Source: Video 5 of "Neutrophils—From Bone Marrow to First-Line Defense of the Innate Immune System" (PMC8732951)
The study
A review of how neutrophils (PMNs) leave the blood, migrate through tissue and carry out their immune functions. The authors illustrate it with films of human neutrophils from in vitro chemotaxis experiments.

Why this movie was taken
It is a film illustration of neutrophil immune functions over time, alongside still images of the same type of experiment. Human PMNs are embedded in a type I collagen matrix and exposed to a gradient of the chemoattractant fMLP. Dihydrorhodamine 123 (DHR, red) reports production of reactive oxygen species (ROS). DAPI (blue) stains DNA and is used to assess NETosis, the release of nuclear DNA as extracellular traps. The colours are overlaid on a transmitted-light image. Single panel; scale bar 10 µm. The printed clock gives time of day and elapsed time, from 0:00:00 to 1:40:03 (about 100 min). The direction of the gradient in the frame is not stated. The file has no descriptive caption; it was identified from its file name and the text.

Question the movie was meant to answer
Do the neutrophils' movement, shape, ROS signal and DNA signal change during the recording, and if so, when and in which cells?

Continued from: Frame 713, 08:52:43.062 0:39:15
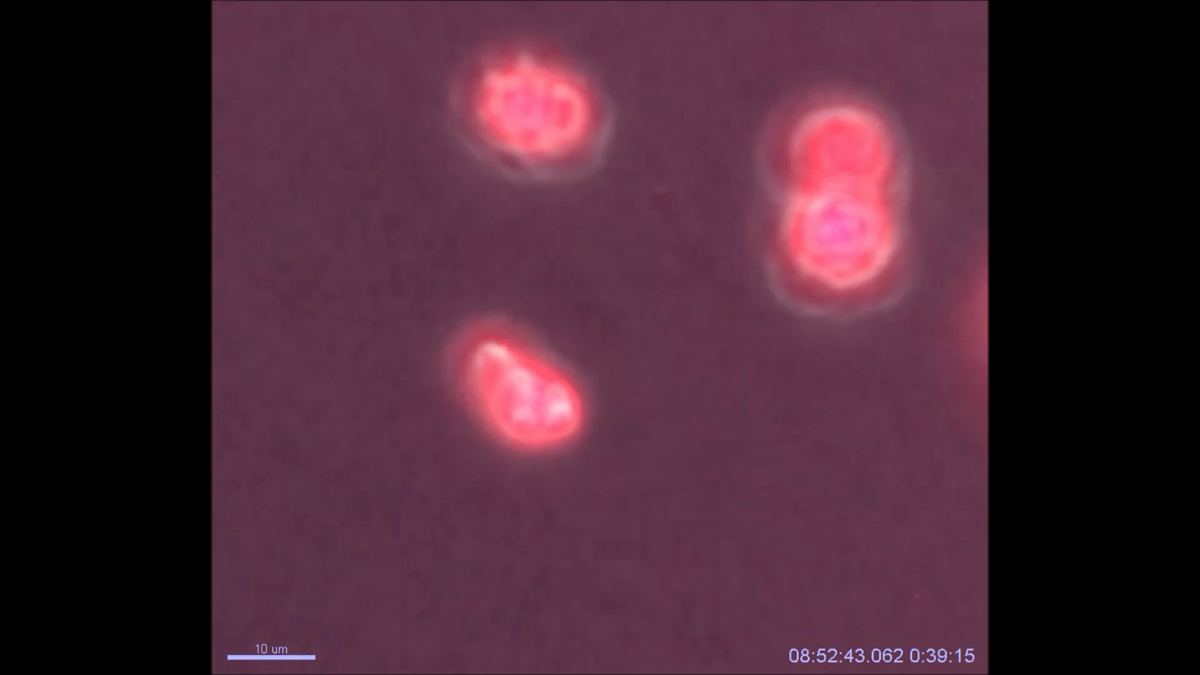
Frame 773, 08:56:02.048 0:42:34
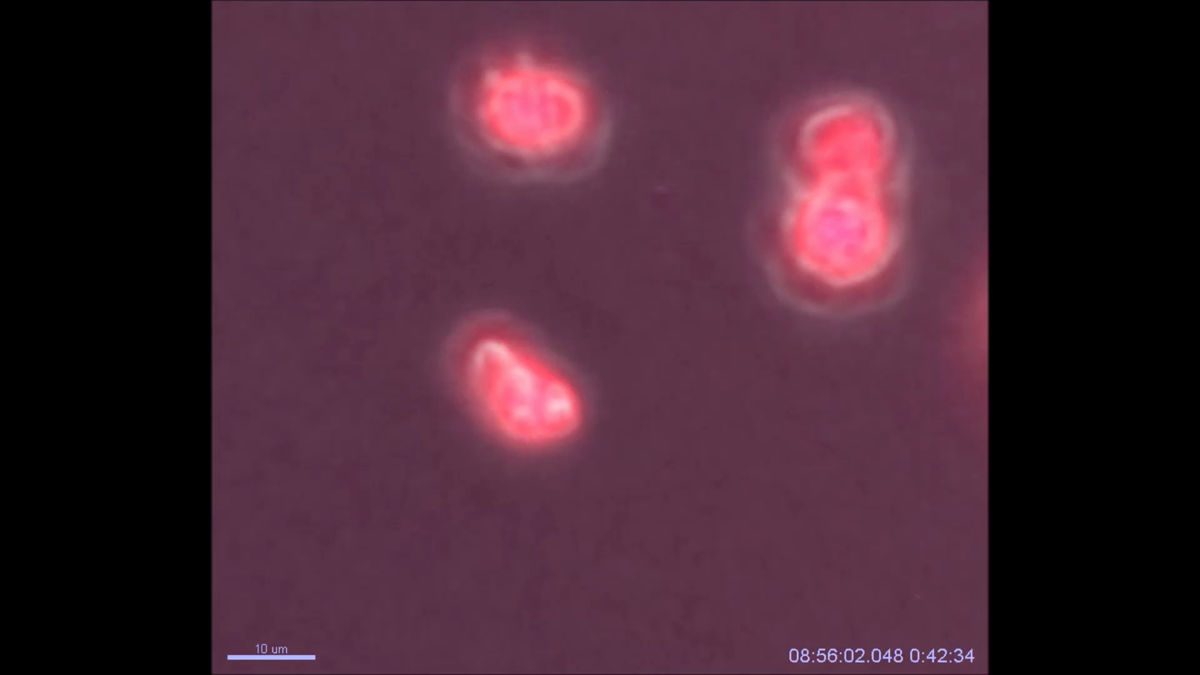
The upper cell of the right-hand pair is the only neutrophil that clearly changes. Its DHR-bright contents draw inward while its outer boundary stays closed. From about 40:54 a thin rim separates from the bright interior, and by 42:34 a DHR-poor crescent lies between them, with the bright core narrowed from roughly 12 to 9 µm and the waist against its partner sharper. Cytoplasm and granules are probably retracting from a still-attached cell edge, although a shift in depth could also sharpen the rim. The cell still shows no clear DAPI, so this remodelling precedes detectable dye entry.

The middle neutrophil shows a similar, weaker change: a faint margin becomes clearer around its far end while its body barely moves, so its slow stretching has largely stopped. The uppermost and lower right cells keep their outer rims and central DAPI with little change. This is a slow phase of intracellular rearrangement, with DNA still confined and no trap released.

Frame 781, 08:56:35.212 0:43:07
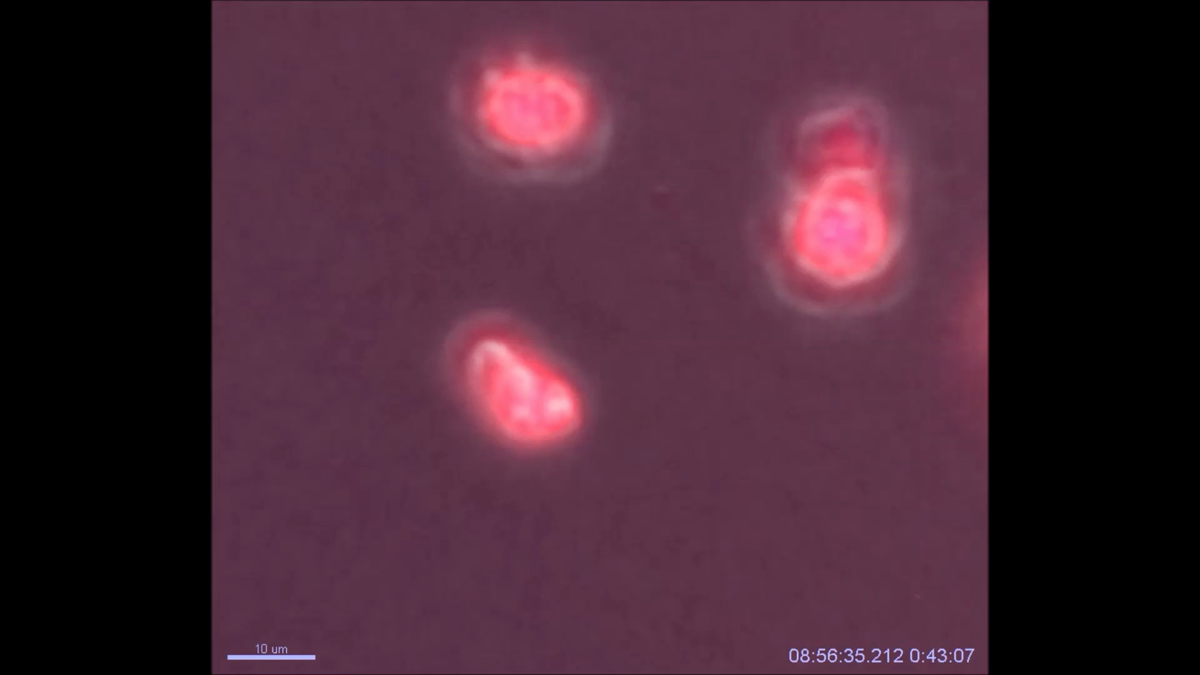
The upper cell of the right-hand pair abruptly loses much of its DHR signal within 33 s, after minutes of slow inward retraction, most likely because its plasma membrane has failed and let soluble rhodamine escape. The fall is about half in its outer part and a third over its centre, and the real loss is larger because the signal had been at the display limit. Its outer boundary persists as a fainter shell around a dim core about 7 µm wide, so the cell is emptied rather than displaced. The other neutrophils keep their brightness, which argues against a change in illumination. A drop out of focus could contribute, and loss of mitochondrial potential could also redistribute the dye. The dimming therefore probably reports lost dye retention, not reversal of oxidation.

The earlier contraction now looks like a prelude to lysis. DAPI is still not clear in this cell, so dye entry into its DNA may lag, and NETosis cannot yet be separated from necrotic lysis. Its lower partner now shows a distinct, tapered upper contour, either newly exposed or bulging slightly, and its central DAPI stays confined. The uppermost and middle neutrophils are essentially unchanged.

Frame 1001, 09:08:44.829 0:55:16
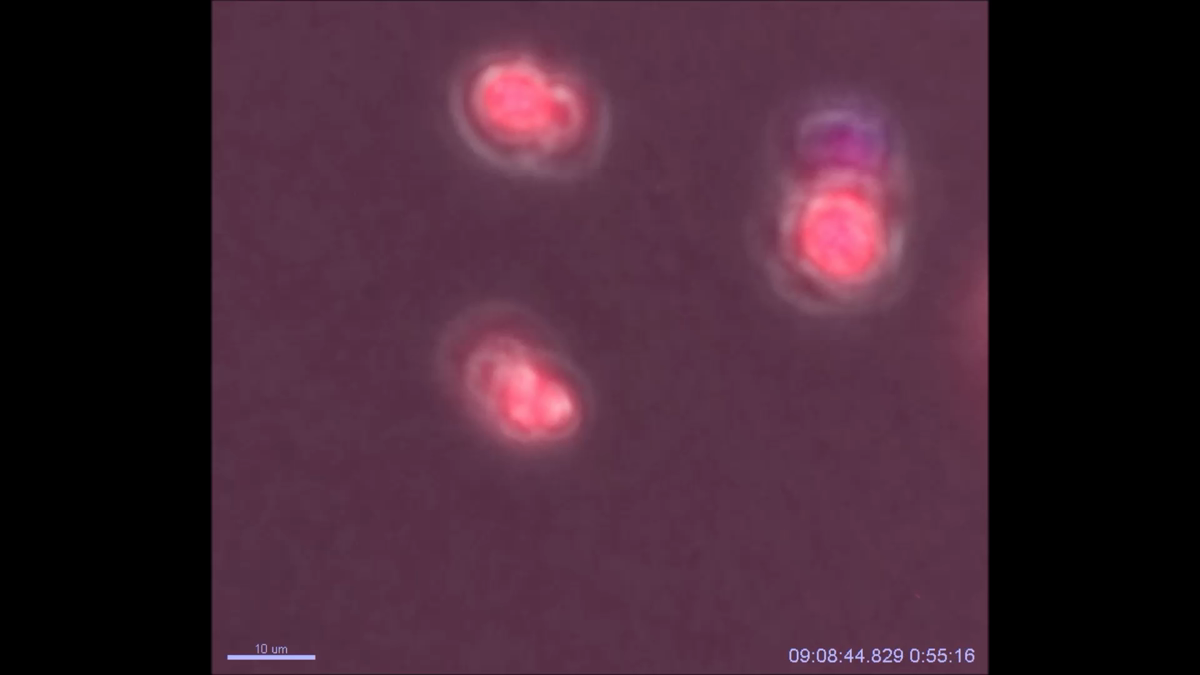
The upper cell of the right-hand pair now admits DAPI to its DNA, which supports the earlier inference of membrane failure. A faint DAPI tint appears by 44:46 and strengthens over about 10 min as residual DHR dims, until a diffuse signal fills much of the emptied body. Dye entry thus lags the abrupt DHR loss, probably because DAPI must diffuse in and bind. The spread of the signal could mean decondensed chromatin, but the cell lies out of focus and no strands extend beyond it, so necrotic lysis remains as possible as NETosis.

The other cells keep bright DHR while their contents draw inward. The uppermost neutrophil's core divides by a cleft from about 46:59, and by 55:16 one domain has become small and DHR-poor within an outer rim that barely moves. From about 53:04 the middle cell's contents leave its far end, exposing a faint shell. This resembles the upper cell's prelude to lysis, but neither has emptied. The lower right cell's central DAPI weakens by about a third yet stays in a compact core about 5 µm across, and the uppermost cell's fainter signal changes little. Bleaching or a change of depth could explain the weakening. In neither cell does DAPI climb as it does in the lysed partner, fitting membranes that are still largely intact.

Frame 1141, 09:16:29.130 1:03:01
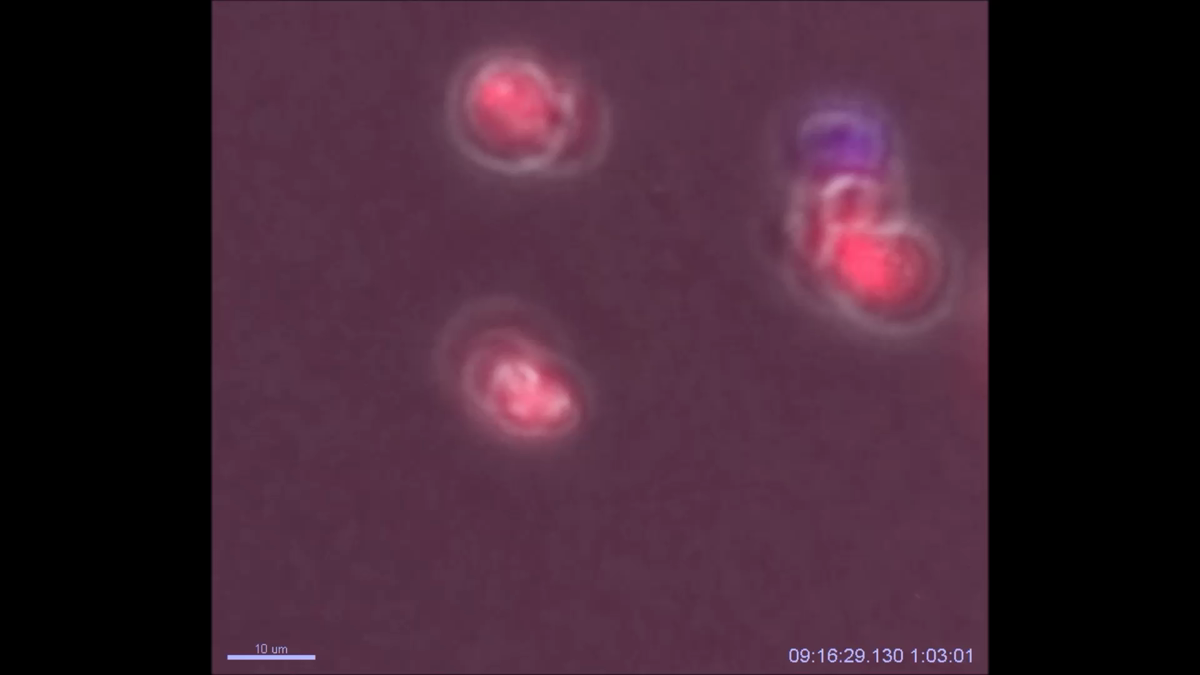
The lower cell of the right-hand pair balloons out of its old outline, probably because its cortex gives way and internal pressure drives cytoplasm into a giant bleb. It changes little until about 1:00:15, when its outer flank bulges. The bulge is a distinct, DHR-poor lobe by 1:01:21, and in the last 33 s before 1:03:01 the bright core moves about 5–6 µm into it, leaving a smooth, round body with most of the DHR signal. The old body stays behind, dimmer and folded. Renewed crawling could also move the contents, but the smooth contour and the body left in place favour blebbing. The strong DHR shows the membrane still retains dye. The core's weak DAPI signal travels with it, so the nucleus has probably been pushed into the bleb.

Its lysed partner gains DAPI as residual DHR fades, consistent with continued dye entry, but chromatin stays confined. The uppermost neutrophil's core rounds up beside a DHR-poor lobe, and the middle cell's contents condense slightly. Both dim modestly, through slow leakage or bleaching, without emptying.

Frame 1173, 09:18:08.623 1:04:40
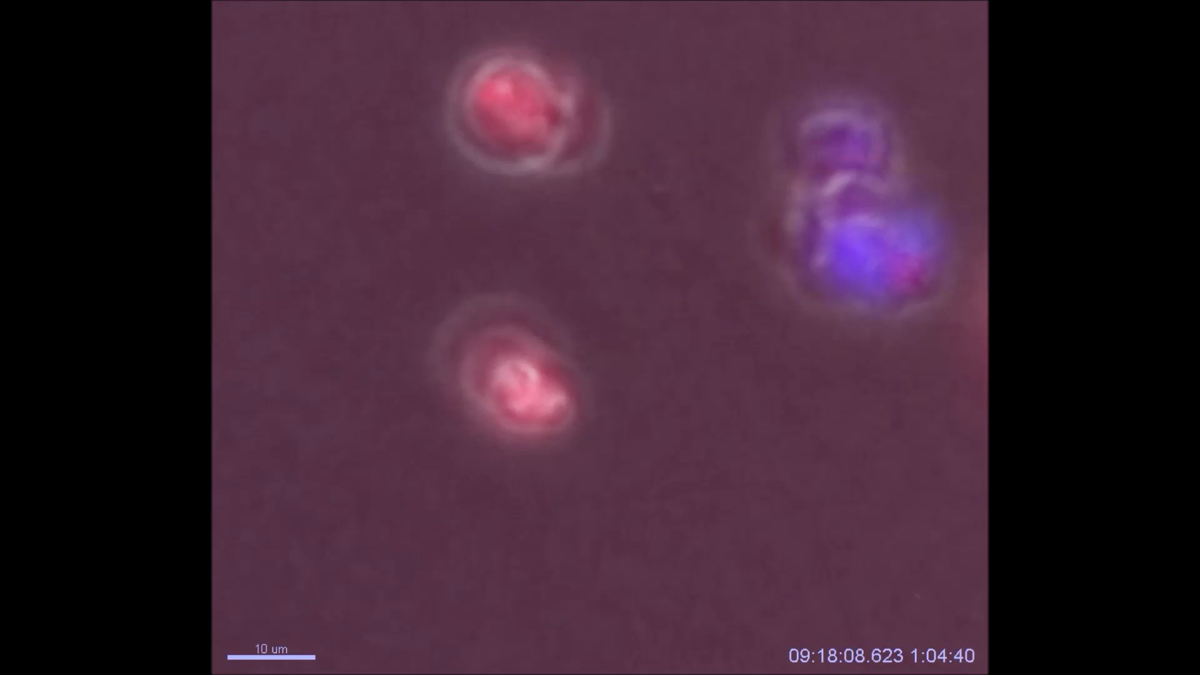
The lower cell of the right-hand pair lyses, and its membrane most likely fails at the giant bleb. By 1:03:34 the bleb's smooth, refractile rim collapses and DHR shrinks toward its far side. By 1:04:07 most DHR is gone and DAPI rises sharply, and by 1:04:40 strong DAPI fills much of the ruptured region. The old body loses DHR along with the bleb, supporting a shared cytoplasm and the earlier blebbing interpretation. A DHR-positive patch about 4 µm wide remains, perhaps dye held in granules or mitochondria.

DAPI enters and brightens within about a minute, faster and more strongly than in the upper partner, suggesting a larger breach or more accessible chromatin. The DNA signal is diffuse, about 14 µm across, where the weak signal before rupture marked a core of about 5 µm, with a hazy part near the bleb's former edge. This fits decondensed chromatin beginning to spill out, as in NETosis, but necrotic rupture and blur remain possible, and no strands are visible. The other two neutrophils keep their DHR with no rise in DAPI, so lysis is cell-specific.

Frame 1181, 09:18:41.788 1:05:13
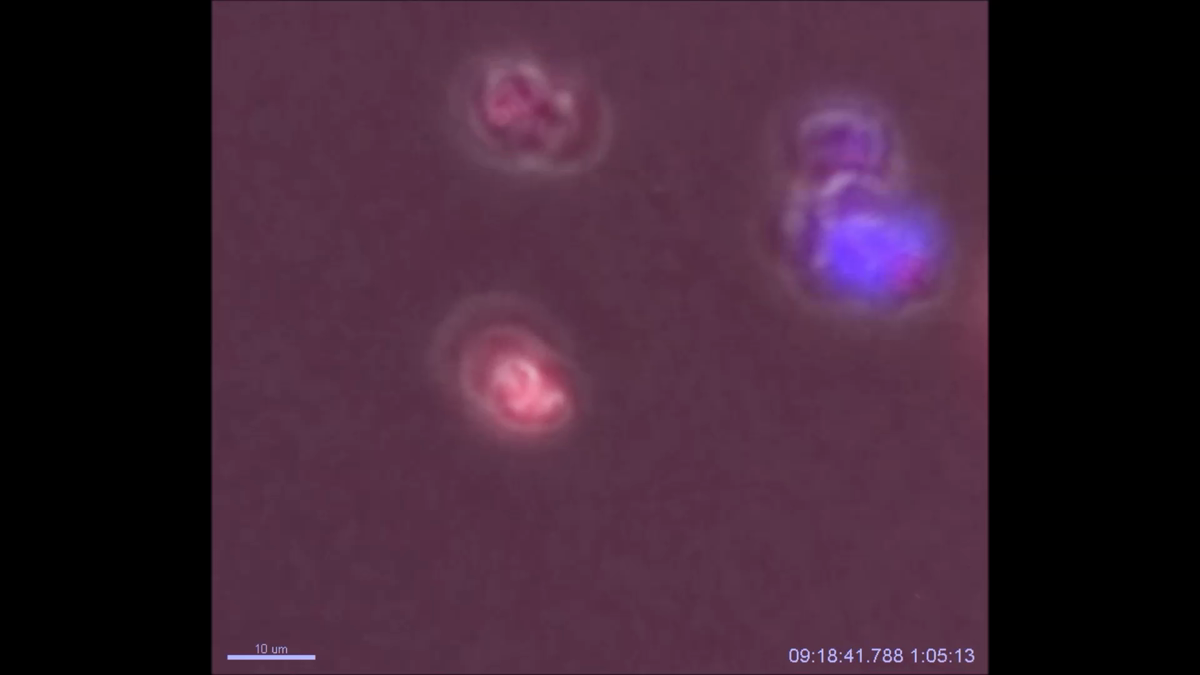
The uppermost neutrophil is the third to lyse: its plasma membrane probably fails and soluble rhodamine escapes within 33 s. The smooth, refractile border of its rounded core, about 11 µm wide, breaks up, and most DHR disappears. A dim patch about 5–6 µm across remains, broken by DHR-poor spots that could be nuclear lobes or vacuoles. The outer shell stays in place, so the cell empties rather than moves. The middle neutrophil keeps its DHR, which argues against an illumination change. Contents drawing inward before abrupt dye loss repeats the sequence in the upper cell of the right-hand pair, supporting that retraction as a prelude to lysis. DAPI has risen only slightly here, so it is beginning to reach the DNA as the rhodamine leaves.

In the lower cell of the right-hand pair, DAPI strengthens and fills the ruptured region more evenly, as expected if dye is still binding accessible, perhaps decondensed chromatin. Its DHR patch persists. No strands extend beyond it, so NETosis remains unproven.

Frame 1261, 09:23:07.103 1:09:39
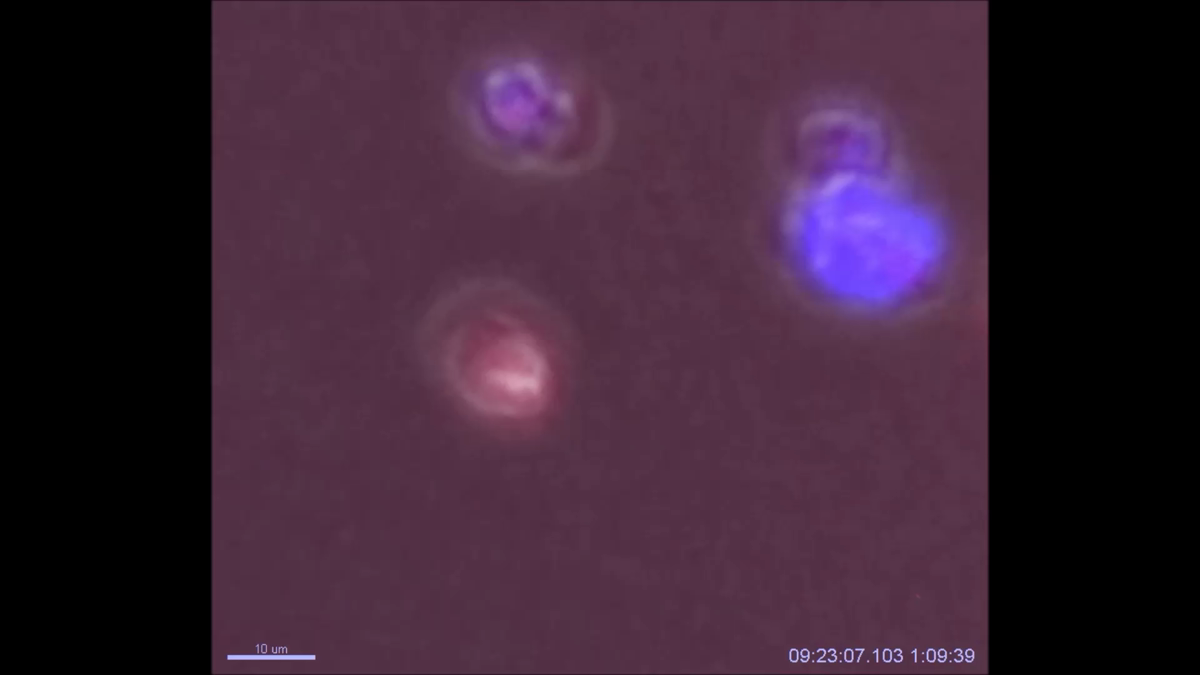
The lysed lower cell of the right-hand pair now probably loosens its chromatin into the space of its own remains. Its DAPI-positive DNA spreads from about 13 × 10 to 17 × 13 µm, mostly by 1:07:26, then slows. The edge facing the old body and the lysed partner advances 2–3 µm, while the edge at the ruptured bleb gains about 1–2 µm. DAPI is already at the display limit, so brightening can explain part of the widening but less easily its bias toward the old body. Chromatin swelling after histone charge loss or proteolysis, known from NETosis, would fit. The surrounding remnant or collagen may be containing it, and no strands emerge.

The uppermost neutrophil takes up DAPI clearly from 1:05:46, about half a minute after its DHR loss, which supports its membrane failure. Its signal is weaker and stays in the shrunken core, so lysis need not bring the same chromatin expansion.

The middle neutrophil rounds up, shifts about 2 µm and gradually dims. It still holds some DHR without a rise in DAPI, so its membrane probably remains intact, with slow leakage, bleaching or defocus behind the dimming.

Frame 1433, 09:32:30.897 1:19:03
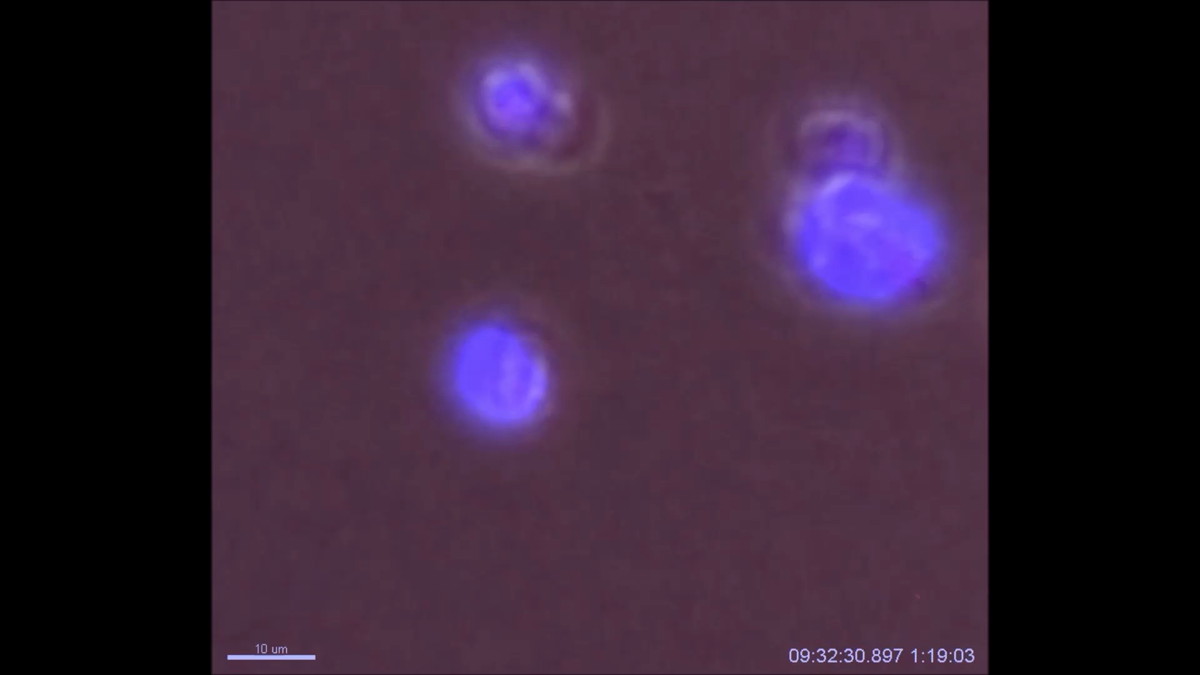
The middle neutrophil becomes the fourth to lyse. Its refractile body starts to collapse by 1:10:12, and by 1:10:45 its plasma membrane has probably failed: most of the DHR left is gone, only a granular remnant stays, and the first faint DAPI is rising. Dye loss and dye entry therefore fall within the same 33 s here, and the earlier gradual dimming may have been a prelude to lysis.

DAPI is clear by 1:11:18 and by 1:12:25 is strong on the side opposite the granular, formerly DHR-bright region. By about 1:16 it covers most of the body, roughly 11–12 µm across, then widens only slowly. DAPI is probably binding an accessible nucleus whose chromatin loosens into the emptied cytoplasm, as in NETosis, though necrotic nuclear swelling and out-of-focus glow could look similar.

The uppermost neutrophil's DAPI strengthens as its residual DHR fades, taking about 12 min to match the middle cell's brightness, and its stained DNA is about 8 µm across and confined to the core. In the right-hand pair, the expanded DNA of the lower cell has reached a plateau, and the upper cell stays weakly stained. All four cells are now permeable, but no strands spread into the collagen, so trap release remains unproven.

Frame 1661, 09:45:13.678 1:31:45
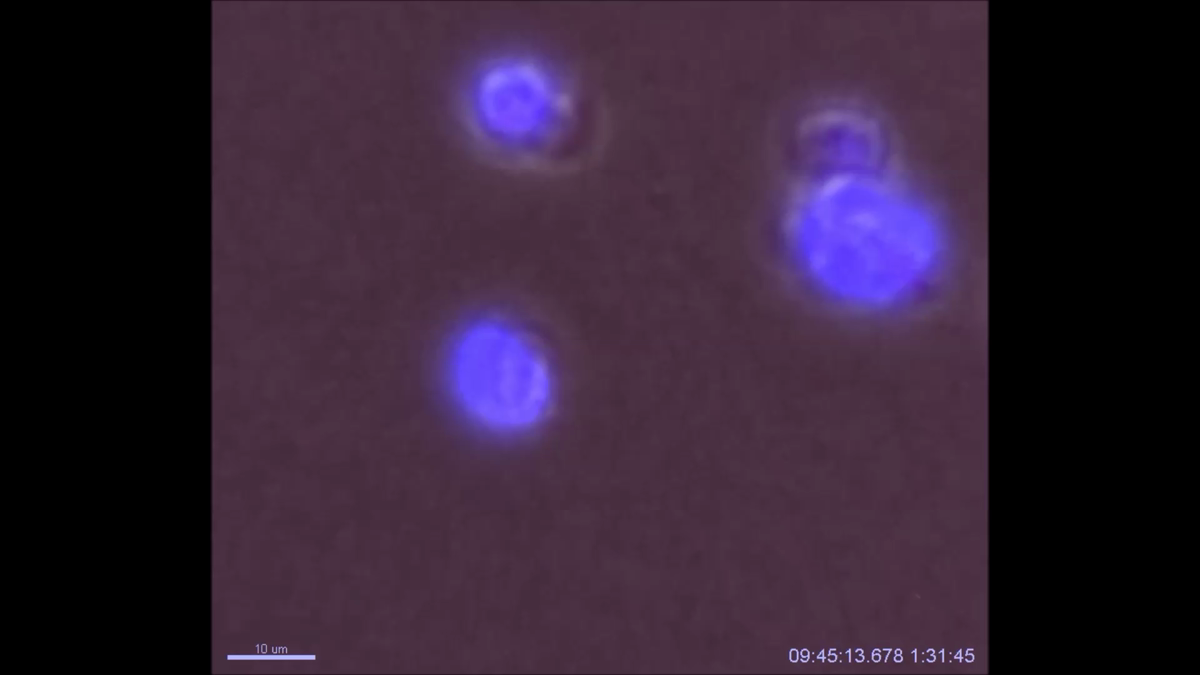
The four lysed neutrophils now behave as passive remnants: none moves, reseals or builds up DHR again over nearly 13 minutes. The uppermost cell still takes up DAPI: its total signal rises by about a third and the stained area widens from about 8 to 10 µm, so DNA signal now fills most of the shrunken core while the residual DHR tint is lost. It stays inside an outer shell that keeps its place. Slow dye binding could explain this, but gradual chromatin loosening cannot be excluded because the brightest part is already at the display limit.

In the lower cell of the right-hand pair, the last faint DHR tint near the outer edge fades by about 1:25, probably through rhodamine loss or bleaching. The background also loses DHR signal, so the fading is not purely cellular. Its expanded DNA keeps the same outline, that of the middle cell widens only slightly, and the upper partner remains weakly stained. Chromatin loosening has therefore largely stopped in the two brightest cells, perhaps because the remnants or surrounding collagen confine it. Without strands entering the matrix, permeabilization is well supported but completed NET release is not.

